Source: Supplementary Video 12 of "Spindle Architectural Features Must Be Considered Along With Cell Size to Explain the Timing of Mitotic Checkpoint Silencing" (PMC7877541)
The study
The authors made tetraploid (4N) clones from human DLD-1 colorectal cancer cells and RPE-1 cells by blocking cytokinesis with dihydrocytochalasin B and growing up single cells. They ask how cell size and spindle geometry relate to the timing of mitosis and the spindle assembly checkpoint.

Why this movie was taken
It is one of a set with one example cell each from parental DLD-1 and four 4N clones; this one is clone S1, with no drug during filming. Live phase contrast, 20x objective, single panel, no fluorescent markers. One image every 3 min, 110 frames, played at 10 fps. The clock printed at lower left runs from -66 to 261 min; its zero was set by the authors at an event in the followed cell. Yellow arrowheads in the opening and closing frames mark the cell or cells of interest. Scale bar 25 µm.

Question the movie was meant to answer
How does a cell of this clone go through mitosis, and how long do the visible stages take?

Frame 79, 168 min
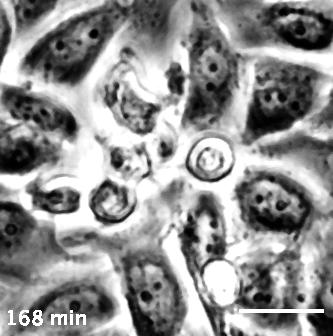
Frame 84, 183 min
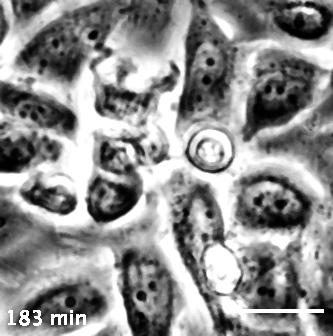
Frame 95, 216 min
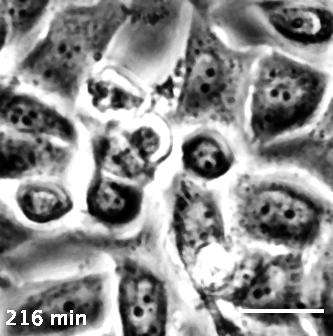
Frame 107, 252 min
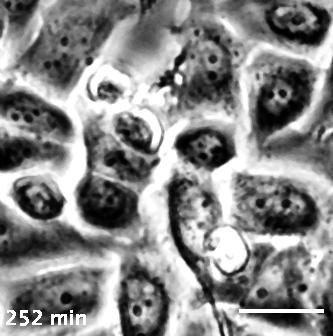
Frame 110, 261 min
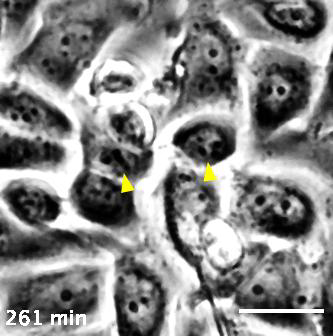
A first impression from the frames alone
Candidate cell-in-cell contact: a body in a clear crescent pressed into a new daughter. Seen: from 204 min a compact dark body lies in a clear curved shell against the angular daughter. It becomes a larger mottled oval from about 234 min, the shell narrows to a crescent, and a bright boundary separates it from the daughter until 261 min. Established: a body in a vacuole-like space beside a host is a typical phase-contrast appearance of entosis or engulfment, and mitotic rounding or weak adhesion can promote entosis in some epithelial lines. Inference: a poorly adherent product of an abnormal mitosis may be partly internalised by a newly divided cell. A cell lying alongside with a phase halo would look similar.

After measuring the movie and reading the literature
Apparent swallowed cell is probably a rounded neighbour
In one movie, a round body in a bright crescent that seems to sink into a newly divided cancer cell is most likely a newborn daughter of the cell above, lying alongside, with the bright rim that round cells often show in phase contrast.

Whether a membrane covers the body cannot be tested here: there is one phase-contrast plane, no marker and no true cell-in-cell structure for comparison. What follows concerns one event.

The first reader saw a compact body, cradled in a bright crescent, pressed against the angular daughter of the followed S1 cell. That is real. From 204 min the body and crescent are plain, and from about 216 min a bright line divides body from daughter. The body dips from about 10 to 8.5 um and then enlarges to 11-12 um. The narrowing of the crescent depends on how it is measured.

The body probably comes from the cell above. That cell had been round since about 57 min; it stretches at 195 min, narrows at 198-201, and at 204 min there are two bodies, one of them in the crescent. A thin strand joins them in frames 96-101 and may be their remaining bridge. Only two frames cover the split, dark area is not conserved across it, and a pale lobe already lay at the spot, so this origin is likely, not certain.

The crescent is poor evidence of a vacuole. In this movie 5 of 5 other round cells, none visibly inside another, show a similar arc in at least one frame; 4 of 4 flat cells do not. The measure shifts with the chosen centre and fails in Videos 14 and 15, so the eye comparison carries part of the weight. Beyond the crescent's outer line the image is bright: dark pixels lie on 4-19% of rays, against 10-36% for round cells without a host. No host rim is therefore seen, though one thinner than about 0.6 um would be missed. The authors' own data say small 4N clones round up more in mitosis.

Similar-looking round daughters have an ordinary end: 3 of 3 followed far enough flatten or darken, including one in the S2 movie that sat in a crescent against its sister. The body here had not flattened by the last frame.

Published entosis in adherent cells shows complete covering, a displaced host nucleus and later shrinkage. None is seen. Mitotic entosis does begin with a daughter pressed on a neighbour, so about 7% stays on internalisation. Of four other movies, none shows a convincing cell-in-cell structure.

The paper does not mention the body, which appears unlabelled in Figure 3A. The observation stands in part; engulfment is not supported; interest is low.

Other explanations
1. Partial or complete internalisation (mitotic entosis), about 7%. FOR: a post-mitotic daughter pressed on a neighbour is how mitotic entosis starts (PMC5505699); the thin dark line could hide a covering membrane thinner than this 0.3 NA image resolves; the body dips in size before enlarging. AGAINST: no dark host rim beyond the line; the crescent faces away from the host; no crescent-shaped host nucleus; final enlargement rather than the shrinkage of later entosis stages (PMC5624876); 5 of 5 cells without a host give the same arc.
2. The pale lobe at the site since about 147 min enlarged or fused to form the body, about 10%. FOR: overlap of position through frames 72-91; dark area not conserved across the split. AGAINST: a dark mass seems to arrive between frames 90 and 91. This also gives an ordinary, uninternalised body.
3. Dying or detached cell resting there, about 3%. FOR: round and bright. AGAINST: mottled internal structure and final enlargement.
Splice or focus jump at the event: frame differences at 90-92 are ordinary (20.8-28.6); the largest, 43.1, is at 102-103 and could affect comparison of sizes before and after it.

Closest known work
PMC5505699 (opened in parts), nearest: mitotic entosis. Same: a cell during or just after mitosis pressed on an adherent neighbour. Differs: Cdc42-depleted 16HBE, enclosure shown by confocal and CLEM, LC3/LAMP1 on vacuoles, most inner cells die. Here no enclosure is shown.
PMC5624876 (opened in parts): entosis in adherent A431 and MCF7 at 1.5-2%, phase contrast matched to SEM. Same: a compact rounded body. Differs: complete covering, crescent host nucleus and later shrinkage.
PMC6988830 (abstract only): phase halo and shade-off as artefacts, in amoebae.
Left as new: nothing shown. One search found no DLD-1 entosis paper, which is not proof of absence.

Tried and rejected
First ray measure: noisy. Second: several seeds off-centre. Third: kept, but a check shows it depends on the chosen centre and fails on Videos 14 and 15, so it supports and does not prove. Fixed-box dark areas: do not conserve area. Crescent narrowing: rejected as not robust. Outside-rim test: cannot see a rim thinner than about 0.6 um; in Video 11 the background itself is dark (74-100% of rays), so it was compared only within the main movie.

